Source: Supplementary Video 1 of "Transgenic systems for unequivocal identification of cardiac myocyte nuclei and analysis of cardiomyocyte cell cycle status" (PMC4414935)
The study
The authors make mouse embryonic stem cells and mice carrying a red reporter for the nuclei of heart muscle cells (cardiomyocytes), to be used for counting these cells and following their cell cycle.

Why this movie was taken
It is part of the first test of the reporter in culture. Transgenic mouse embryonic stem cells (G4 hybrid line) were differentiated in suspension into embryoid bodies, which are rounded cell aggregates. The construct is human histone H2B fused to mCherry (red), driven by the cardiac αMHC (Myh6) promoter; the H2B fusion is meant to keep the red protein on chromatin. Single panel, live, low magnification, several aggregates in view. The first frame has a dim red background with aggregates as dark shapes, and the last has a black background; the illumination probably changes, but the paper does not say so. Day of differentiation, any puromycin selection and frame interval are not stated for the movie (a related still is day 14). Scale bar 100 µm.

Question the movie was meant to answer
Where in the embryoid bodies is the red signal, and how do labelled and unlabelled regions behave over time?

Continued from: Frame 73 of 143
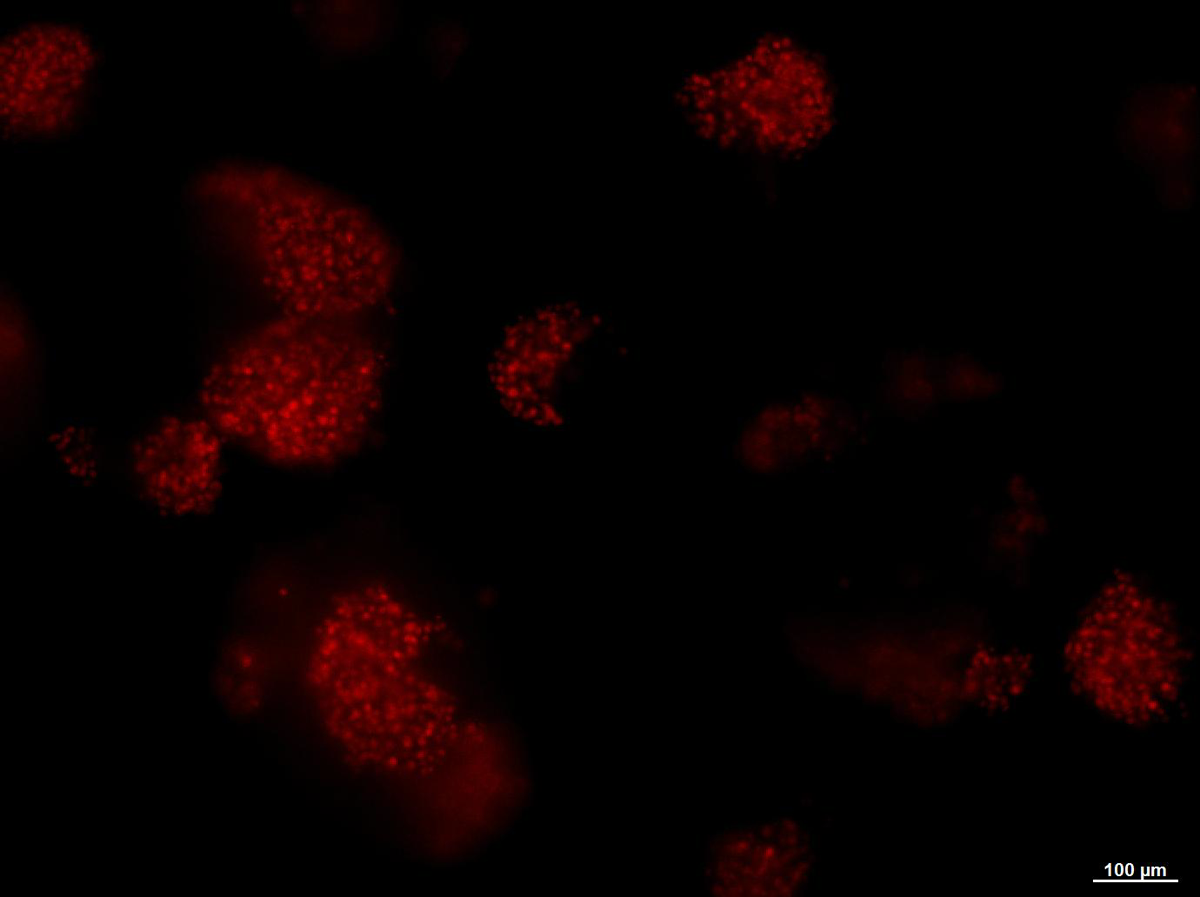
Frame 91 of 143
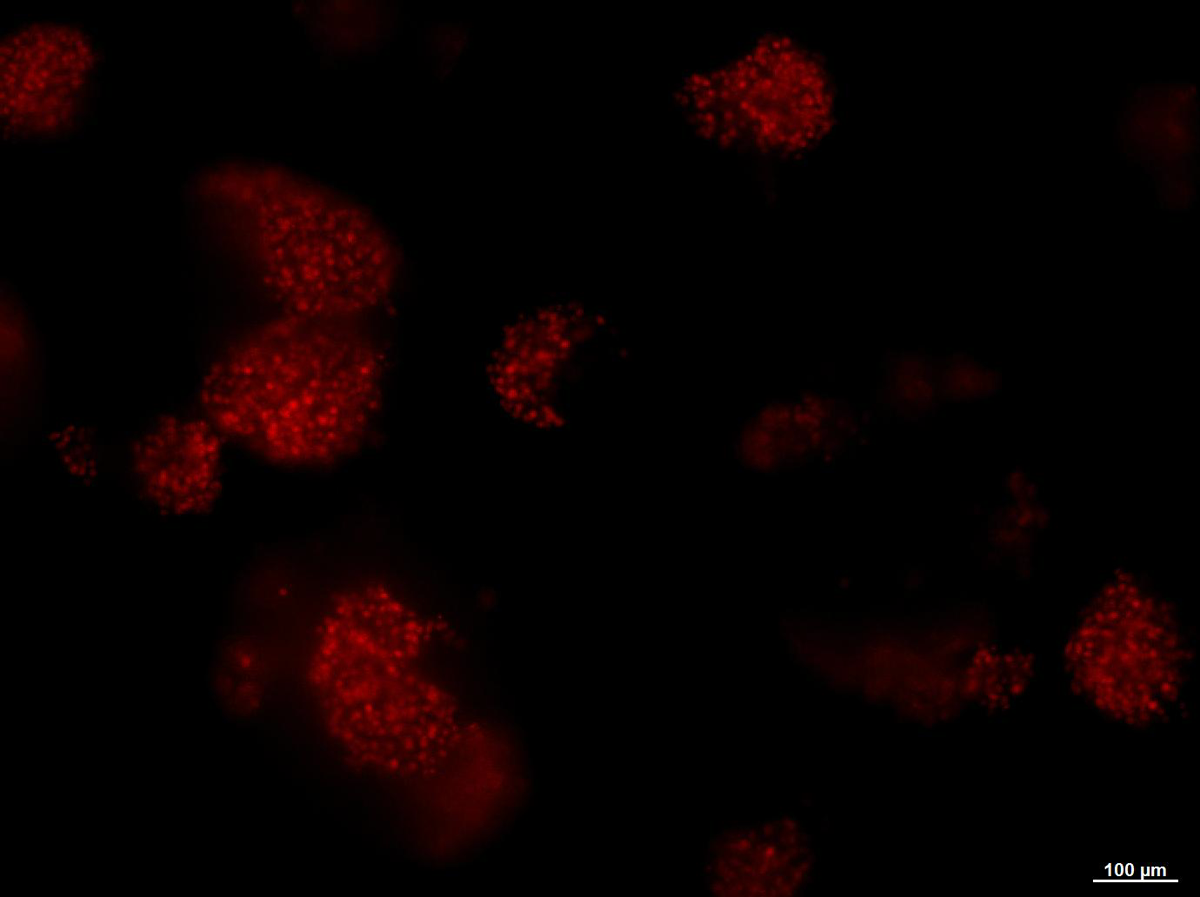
The cardiac patches have gone through another round of beats and most are relaxed again at frame 91. The island of the largest aggregate shortened at 86, the paired caps at 87 and the crescent at 88. An exception is the labelled aggregate at the field's lower edge, which is contracted just now. αMHC-positive territory and contraction therefore coincide in every clearly labelled aggregate, each at its own time.

The large rounded aggregate shows two kinds of contraction. At 80 its upper rim and right-hand clusters move down while the lower lobe moves up, so the two sides draw toward each other across that flank. At 87 the right-hand clusters and the lobe instead move the same way, toward the bottom of the aggregate, as they did at 62 and 73. The opposing directions rule out drift, and the different patterns suggest at least two active foci pulling on the same tissue. Between beats the rim springs back to almost the same position, as expected of elastic recoil.

The caps show that a beat can be shared across a contact, whereas the rounded aggregate's scattered clusters may be too far apart, or too poorly joined through non-cardiac tissue, to follow one pacemaker.

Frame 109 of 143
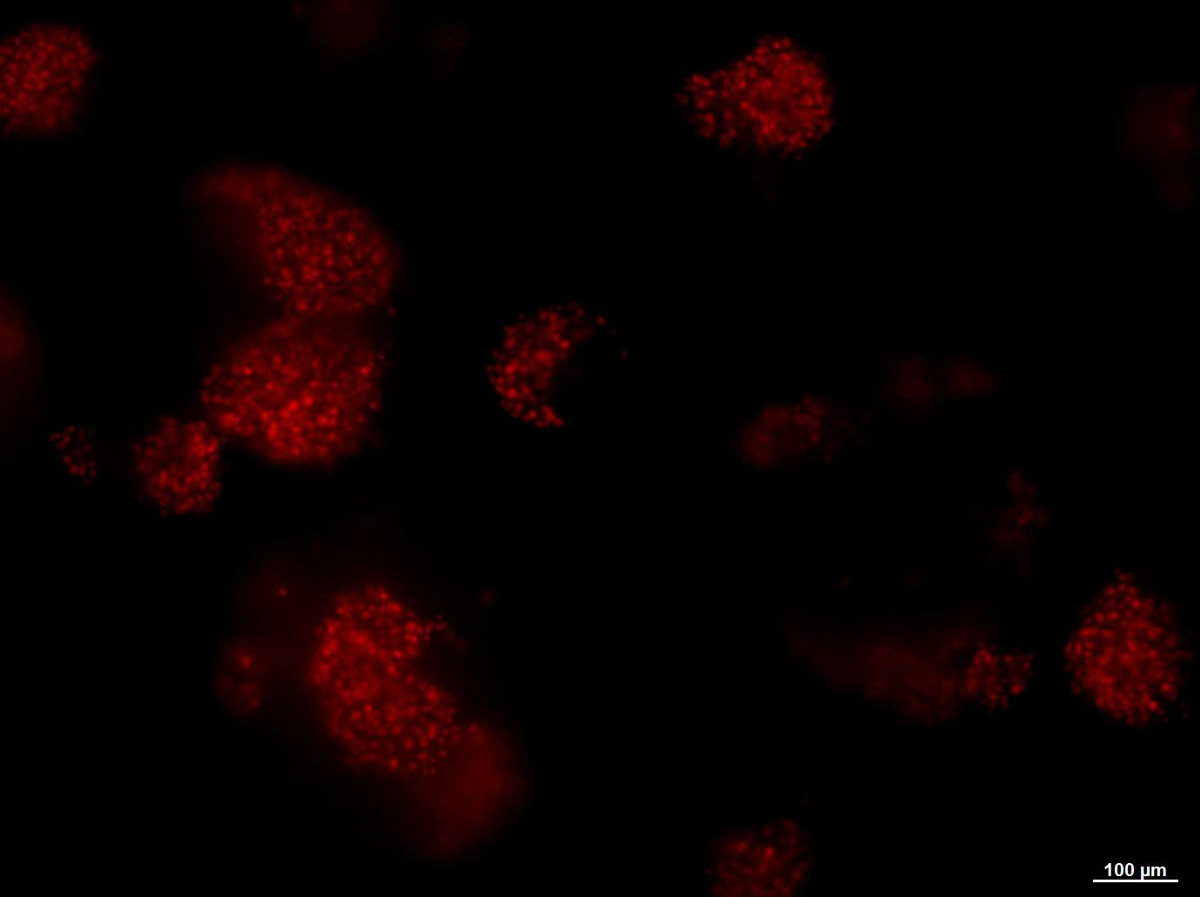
The cardiac patches rest at frame 109 after another cycle. The upper isolated aggregate contracted at about 103, the paired caps at 105, the crescent at 106 and the island of the largest aggregate at 107-108. These beats fall close together, but the aggregates have different intervals, so the near-coincidence is probably chance rather than coupling. The crescent is the steadiest, at about 16 to 17 frames per beat with little variation, while the largest aggregate ranges from about 12 to 22.

The large rounded aggregate contracts repeatedly, its opposite-side cluster at 96, its right-hand clusters and lobe at 99, and its upper rim at 102-103. The last comes about 22 frames after the similar pull at 80, and the right-hand beat 12 frames after the one at 87. Each contraction is over in a few frames, so these patches spend most of each cycle relaxed, and a single frame is far more likely to show rest than shortening.

The reporter signal is steady now that the background has gone, so the earlier dimming of the faint glows owed more to lost background light than to bleaching.

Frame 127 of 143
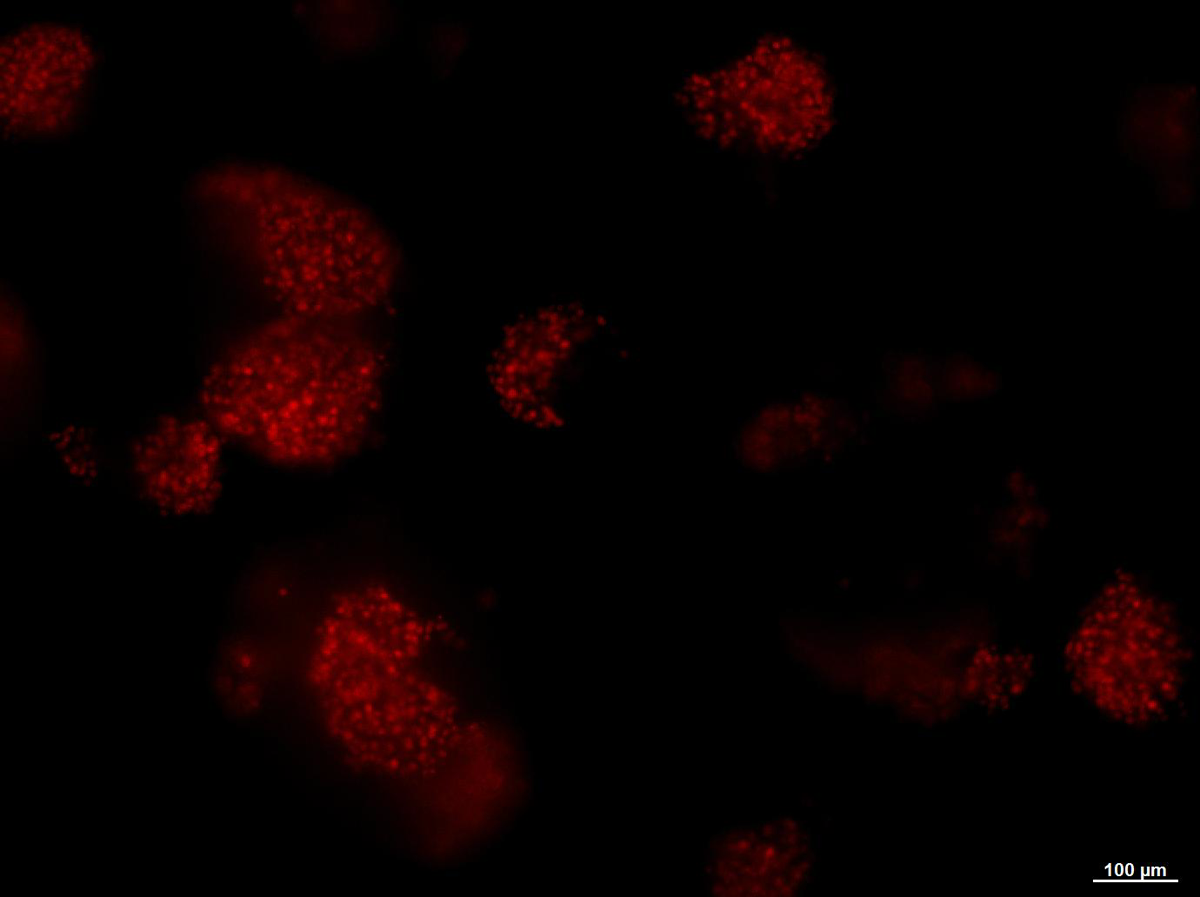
The cardiac patches beat again, and the contacts between aggregates now show who shares a rhythm. The paired caps contract together at frame 121, as at every earlier beat, and both shorten, so one is not merely dragged by the other. Electrical coupling through the seam is the likely cause: in culture, independently beating rat cardiac myocytes synchronise about 90 minutes after touching, when gap junctions form (PMC517946). The small aggregate touching the lower cap is only tugged, by about half a micrometre toward the cap. It may add faint twitches of its own at other moments, about 1 µm or less, so its cardiomyocytes are probably not driven by the cap.

In the large rounded aggregate the right-hand clusters beat at 112 and then move by about 11 µm at 123, the largest shift so far, when the pull from the upper rim and the regular right-hand beat coincide. Two foci firing together would add their forces in this way.

At 127 most patches are relaxed. Separate nuclear dots persist without spreading into the cytoplasm, as expected for a fusion held on chromatin. No nucleus visibly condenses or splits, but a span of only a few beats is too short to judge cell cycling.

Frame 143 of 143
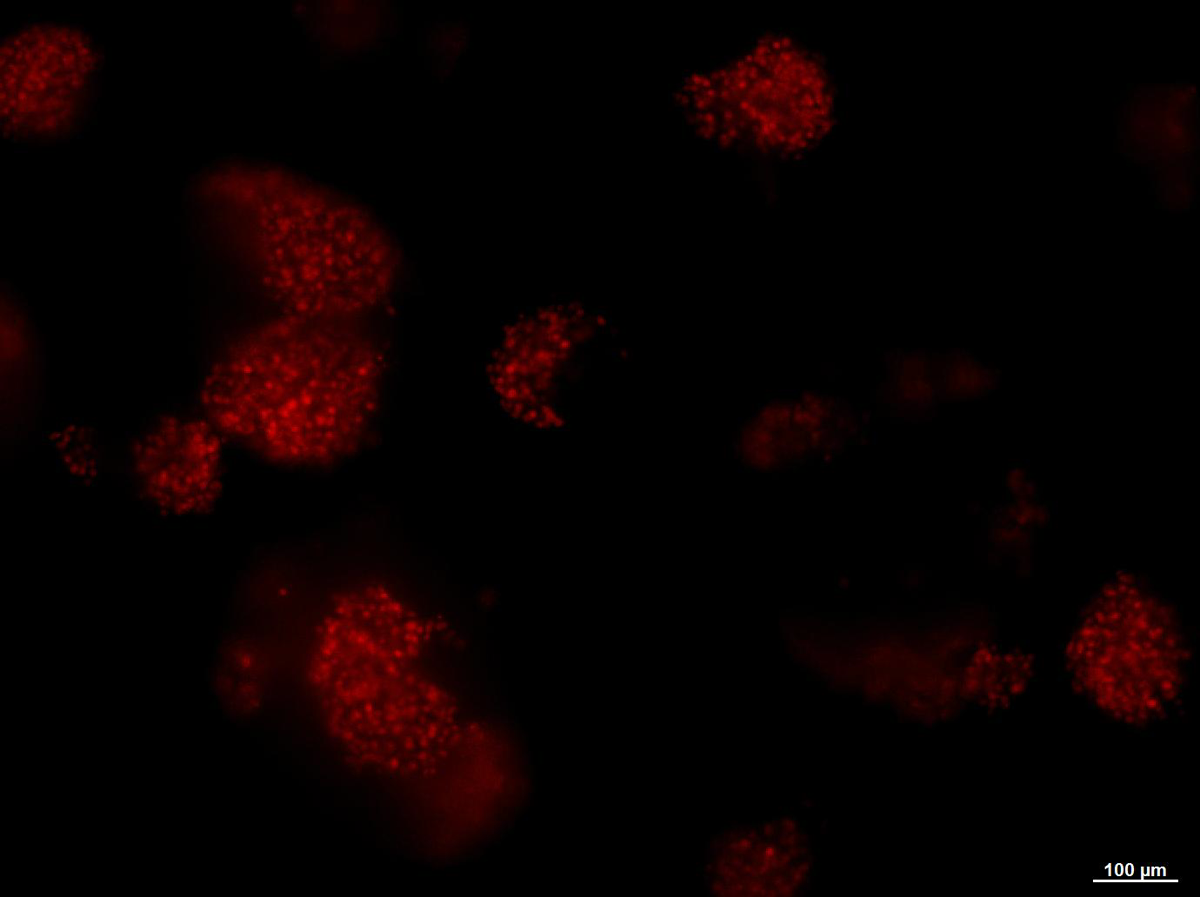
The movie ends with cardiac tissue in mid-beat. The crescent contracted at 138, the island of the largest aggregate at 141 and the paired caps at 142, and at 143 two other labelled aggregates at the edges of the field and the one beside the large rounded aggregate are shortened. The rounded aggregate's right-hand clusters beat at 134, 11 frames after the large combined pull.

The largest aggregate gives a fresh check. A lone H2B-mCherry nucleus and a small labelled cluster lie apart from the main island, across tissue that is now dark, and they shift by about 3.5-4.5 µm when the island contracts. The unlabelled tissue between them evidently transmits force, excitation or both. Those outliers also show that αMHC-active cells are not confined to one patch; they may have differentiated separately or moved away from the island, which this movie cannot distinguish.

In all, the reporter marks regional caps, islands and crescents of cardiomyocyte nuclei. Their pattern is stable, and every clearly labelled patch moves rhythmically, with separate aggregates following separate rhythms. The unlabelled tissue is no longer visible, so how it moves at this stage has to be inferred.

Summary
In these embryoid bodies, only some cells take the cardiac path. Cells that switch on the αMHC promoter make H2B-mCherry, which sits on chromatin and so marks presumed cardiomyocyte nuclei. From frame 1 these nuclei form one-sided caps, islands and rim clusters beside unlabelled tissue, and one small aggregate has no detectable signal. The pattern holds to frame 143, with no obvious gain, loss or division of nuclei.

Every clearly labelled patch beats. Its nuclei jump by about 1-4 µm, and up to about 11 µm in the rim clusters of the large rounded aggregate, then return within a few frames. Most patches repeat every 15-20 frames, and the rounded aggregate's rim about every 12. Times can be given only as frames. If these bodies beat at the 50-70 per minute reported for other mouse embryoid bodies (PMC5744947), the movie lasts roughly 7-10 seconds, which is a guess.

From frame 46 the background light falls, and it is gone by about 55. The unlabelled tissue becomes invisible, while diffuse glows emerge, probably from out-of-focus cardiomyocytes. This is unmasking rather than new expression, and beating continues through it.

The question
The movie answers the question well for the labelled regions. H2B-mCherry is regional, in dense fields of separate nuclei occupying caps, an island, a crescent and rim clusters, and these fields contract and relax repeatedly. Separate aggregates keep separate rhythms: the crescent beats about every 16-17 frames, the paired caps about every 19.

For unlabelled regions the answer covers frames 1-45 only. The unlabelled part of an aggregate moves when its own labelled patch beats, which fits passive dragging. The small unlabelled aggregate shows no beat of its own, only shifts of half a micrometre or less, mostly when the rounded aggregate beats. Contraction therefore goes with the reporter here, but one unlabelled aggregate is a small control, and nuclear motion cannot show which individual cells generate force.

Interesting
1. Many aggregates carry their cardiac cells on one side. This could reflect symmetry breaking by local Wnt, BMP or Nodal signalling, or fusion of a cardiac with a non-cardiac aggregate. The asymmetry is clear, the cause a guess. Mixing differently labelled lines and following a mesoderm reporter from early stages would separate these.

2. The two touching caps beat together at all eight beats seen, while the small aggregate touching the lower cap is only tugged. The caps are probably electrically coupled and the small aggregate not yet. I am confident of the shared timing, less so of the cause. Calcium imaging with a gap-junction blocker would test it.

3. The large rounded aggregate does not follow one rhythm. Its right-hand clusters and lobe pull about every 12 frames and its upper rim about every 21, with the largest shift when both coincide at frame 123. Several poorly coupled foci are the likely explanation, but blocked conduction from one fast pacemaker is possible. Voltage or calcium mapping of the rim would distinguish them.

